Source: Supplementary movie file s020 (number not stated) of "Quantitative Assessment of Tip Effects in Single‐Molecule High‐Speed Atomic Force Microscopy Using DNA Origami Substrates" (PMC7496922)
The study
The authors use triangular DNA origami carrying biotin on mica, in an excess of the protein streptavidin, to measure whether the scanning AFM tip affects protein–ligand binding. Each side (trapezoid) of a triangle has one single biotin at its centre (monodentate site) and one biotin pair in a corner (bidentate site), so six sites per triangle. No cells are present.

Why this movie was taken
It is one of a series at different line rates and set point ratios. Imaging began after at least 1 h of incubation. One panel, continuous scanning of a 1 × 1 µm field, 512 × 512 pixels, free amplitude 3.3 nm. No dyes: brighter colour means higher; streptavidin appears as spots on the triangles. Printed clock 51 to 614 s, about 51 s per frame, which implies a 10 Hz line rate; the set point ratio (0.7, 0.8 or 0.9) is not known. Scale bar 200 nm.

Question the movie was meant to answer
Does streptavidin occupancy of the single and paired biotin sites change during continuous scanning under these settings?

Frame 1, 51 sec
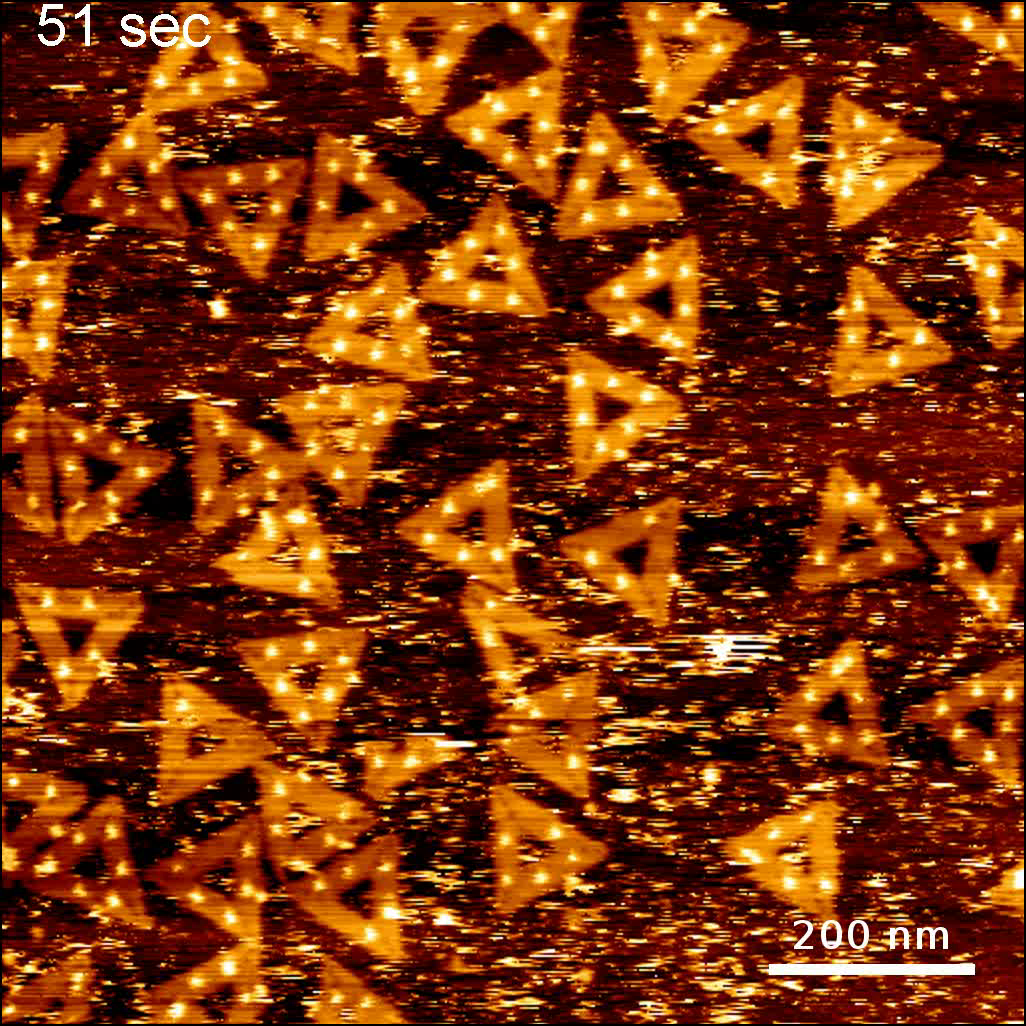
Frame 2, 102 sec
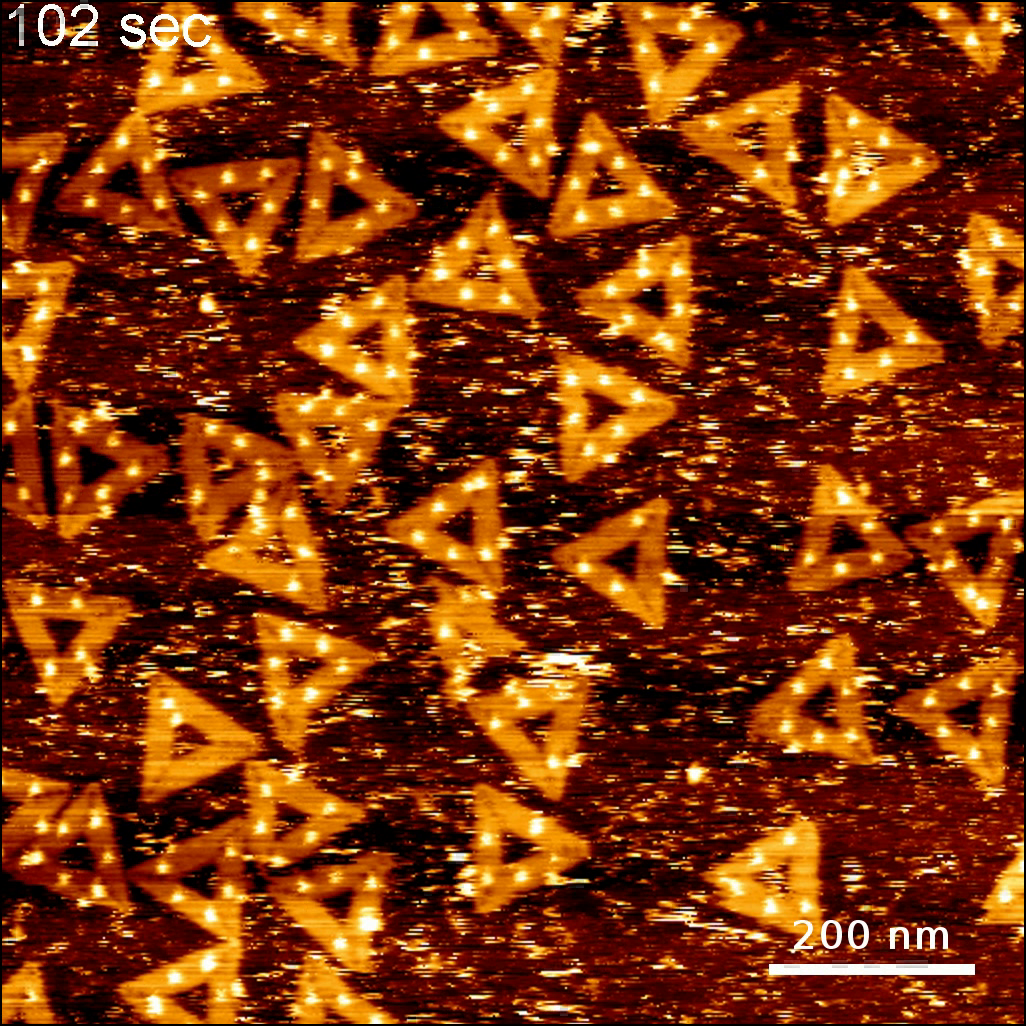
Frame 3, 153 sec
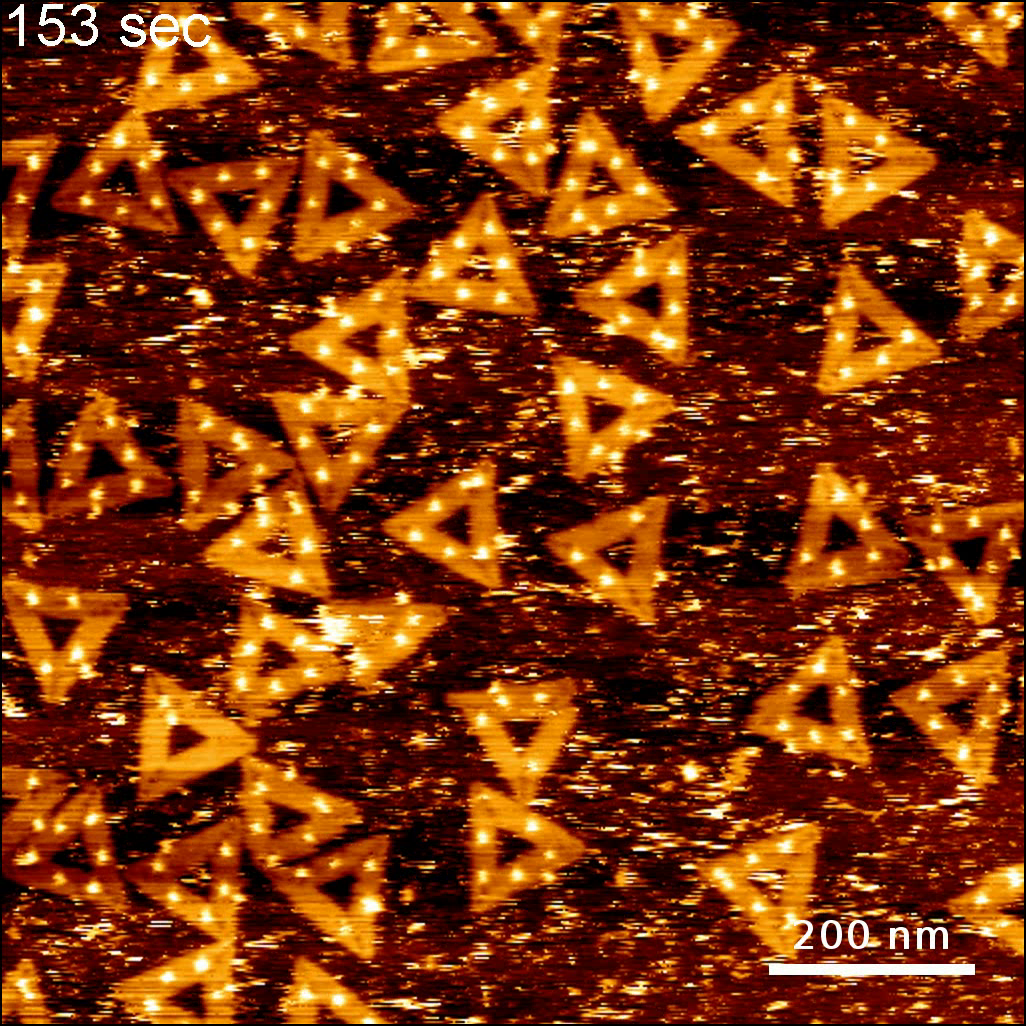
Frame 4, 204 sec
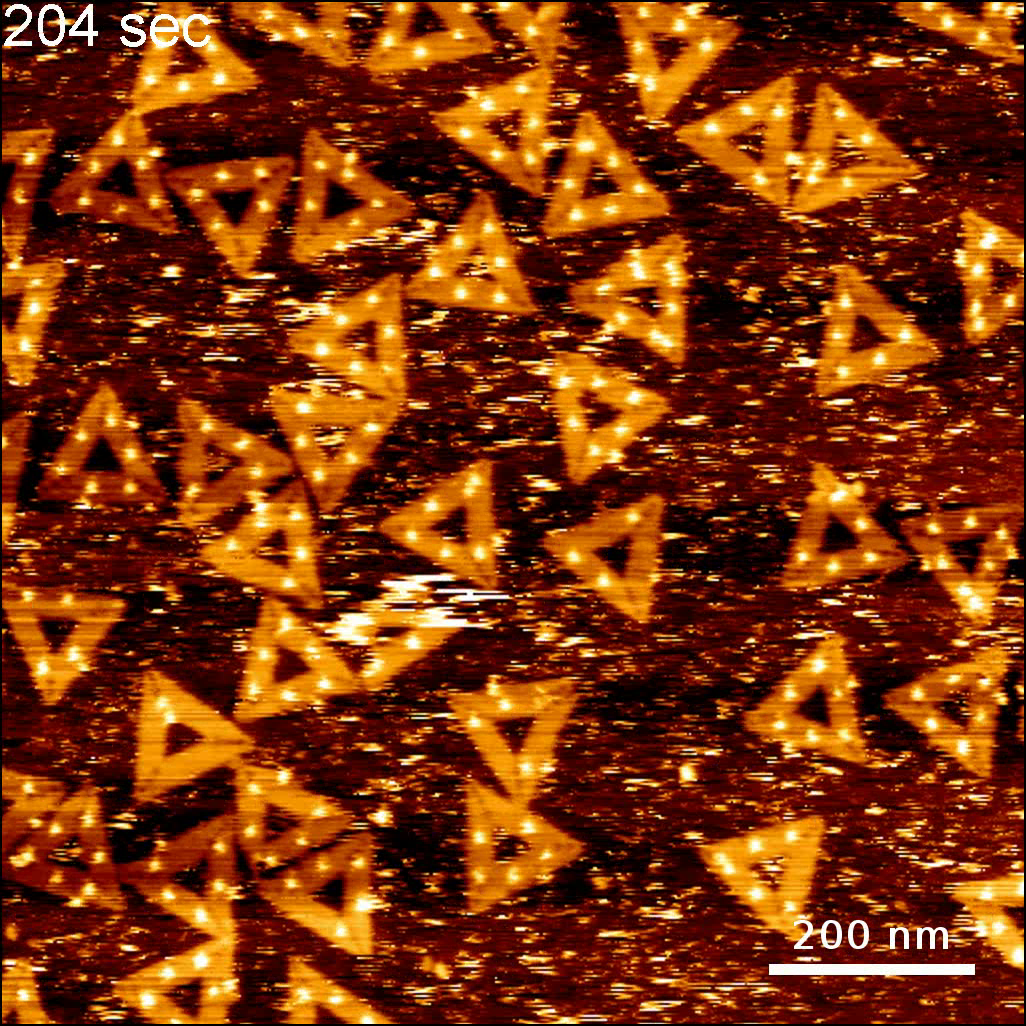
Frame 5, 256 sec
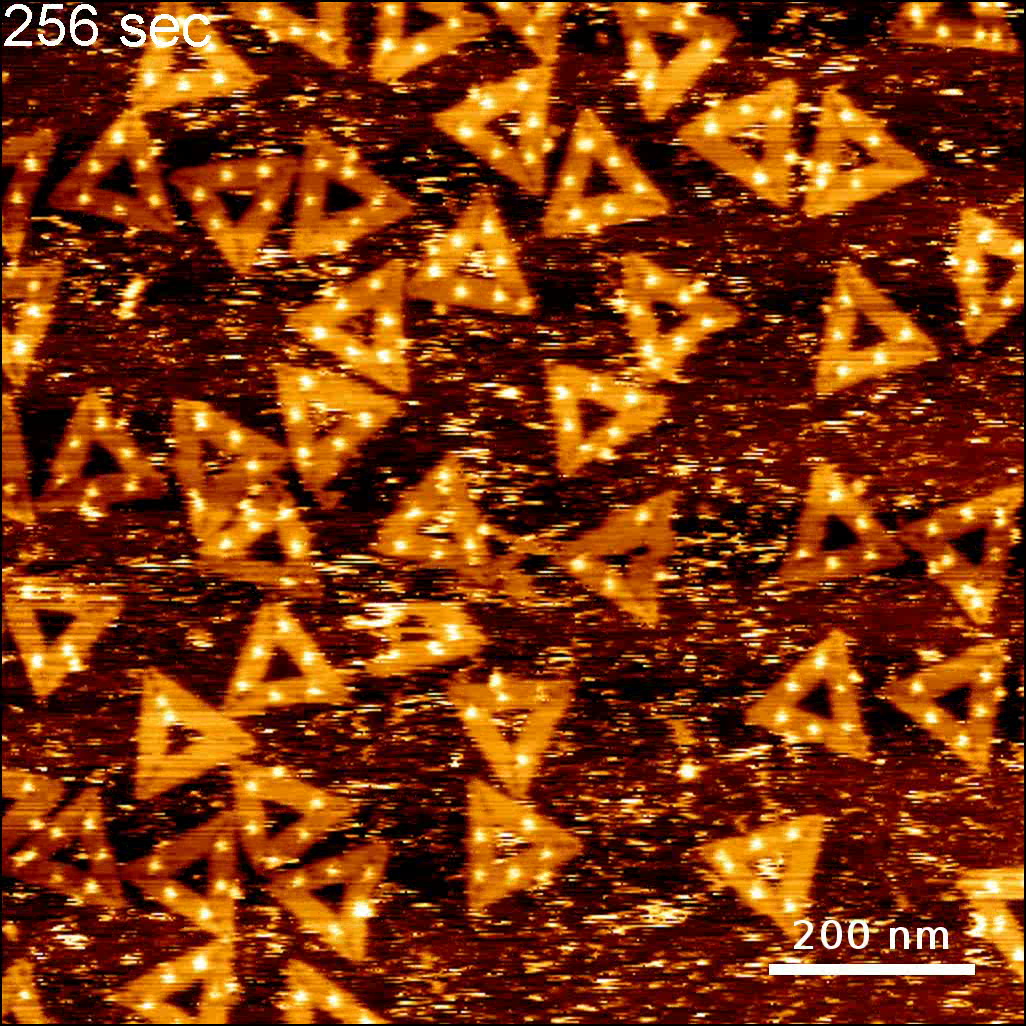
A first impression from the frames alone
The two occupancy plateaus match what missing biotins alone would give. My counts stay at 78-84% for single sites and 91-96% for paired sites. If each biotin position is usable with independent probability of about 0.8, a pair has at least one usable biotin with probability 1 - 0.2 x 0.2 = 0.96, close to the paired count. The steady difference could then come from missing, damaged or buried biotinylated strands, with no difference in bond strength or tip effect. The same model implies that about a third of occupied paired sites (0.32/0.96) are held by one biotin only, so losing protein from a paired site need not mean breaking two bonds. The faster movie, as counted in the summary, falls to about 20% single and 60-65% paired, where this rule would give about 36%, so a real two-bond effect would show only under strong loss. The counts are mine from the frames; the explanation is inference.

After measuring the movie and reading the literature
Missing biotins only partly explain empty sites
In one slow-scan movie about a quarter of the single sites on 28 DNA triangles are empty, mostly at the same places throughout, as missing biotin strands could produce, but the proposed rule linking single and paired sites fails in another movie of the same series.

The cause is not tested here: no movie counts biotin strands, and the one cross-movie test that was decisive went against the proposed rule.

The two occupancy levels are real. I fitted each triangle, found its six sites in the average map, and used the mirror-image positions on the same raft as blanks. Over frames 1-11, 28 rafts gave 75% full single sites (65-85) and 91% full paired sites (83-96), with 6-10% at blanks. The first reader's counts are slightly high but sound.

The empty sites are mostly the same sites in every frame. Fifteen of 84 single and six of 84 paired sites are almost never filled and supply 163 of 204 and 66 of 85 empty observations. Streptavidin was in solution throughout, so missing, unlabelled or inaccessible strands are a natural reading, but altered local affinity would look the same. Some change does occur: singles drift from 80% to 71-75%, with six sustained losses against two gains.

The rule is weaker. In the main movie it predicts 94% for pairs and 91% is seen, compatible within a wide error. In s021 (20 Hz, 27 rafts) singles are 90% full and pairs 85%, where the rule demands 99%; it fails at every threshold, and the empty paired sites can be seen directly. In s002 pairs also tend to fall short; s019 is inconclusive. Singles at 75% and 90% in different movies also argue against one fixed incorporation value, unless preparations differed.

In the fast movie s019 singles fall to 21-33% and pairs stay at 64-80% depending on threshold, above the 40-54% the rule gives from late singles. That agrees with the first reader that pairs are more resistant there. A mixture with some one-biotin pairs roughly reproduces the late pair value on ten rafts, but only 1 of 26 initially full pairs empties as thoroughly as 10 of 21 singles do, which speaks against it.

The paper does not show the plateaus because it tracked five origami chosen for full occupancy in the first image; Figure S4 therefore starts at 100% for this movie. In my sample 14 of 28 rafts were full when first seen.

The idea is in print. PMC11475364 reports 80-90% mono and 94% bidentate occupancy, attributes constantly empty sites to missing or unlabelled staples, and suggests that some bidentate sites lost one biotin. PMC5913233 measured 84% average incorporation. PMC12257290 found about 80% at both kinds of site and preferred local environment. What is left is a caution about the 100% baseline and a rule that does not hold across movies.

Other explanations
(1) Equal independent p for all nine biotins and nothing else, as the finding states: compatible with the main movie (28 rafts), refuted as a general account by s021 (27 rafts), where pairs are not fuller than singles. About 10%.
(2) Bond strength alone with all biotins present, the paper's account: does not readily explain 15/84 single sites empty almost from the start at 10 Hz, nor s021. Something like it is needed under fast scanning, where singles fall to 21-33% and pairs stay 64-80% (s019). About 10% for the static levels.
(3) Altered local affinity at some sites, as PMC12257290 argues for about 80% at both mono- and bidentate sites: not separable from missing strands here. About 25%.
(4) Face-down rafts hiding biotins: not supported in the main movie; singles 76% and 74% in the two orientations. Pairs differ (94% and 87%), but the lower group contains the bare raft, so a small effect on pairs is not excluded.
(5) Counting artefact: blanks 6-10%, conclusion unchanged over thresholds 125-225, contact sheets agree by eye. The 6-10% blank rate would slightly lower true occupancies.

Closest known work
PMC11475364 (opened), nearest: mono- and bidentate biotin linkers on origami by HS-AFM; occupancy 80% and 90% (two mono linkers) and 94% (bidentate). States that constantly empty sites could be missing or unlabelled staples, and that bidentate outliers may have lost one biotinylated staple. Same idea, similar numbers; does not write the p, 1-(1-p)^2 rule and uses another origami.
PMC12257290 (opened): same laboratory; about 80% at both mono- and bidentate sites, attributed to local environment; contrary to the rule.
PMC5913233 (opened): 84% mean strand incorporation, 48-95%.
PMC6271098 (opened in passages): quantum-dot binding 22% to 90% with three biotins per site.
PMC7496922: source.
Left as new: only the whole-field counts of these movies, the rule's failure in s021, and that the 100% baseline is a selection.

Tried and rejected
Face orientation as the source of empty singles (no difference). Threshold dependence. Full independence of sites: one raft is nearly bare, and single and pair counts correlate weakly across rafts (r = 0.36), so defects may be partly shared. s019 tracking kept 14 rafts (10 to the end), used every second frame to frame 59 and nothing later; its empty and full peaks overlap and blanks reach 12-19% at the lower threshold, so its percentages depend on threshold. Frame 1 of s002 (pairs 71%) was left out of the tracking that began at frame 2; it goes further against the rule if taken at face value. A check failed with a script error and was rerun as a check.

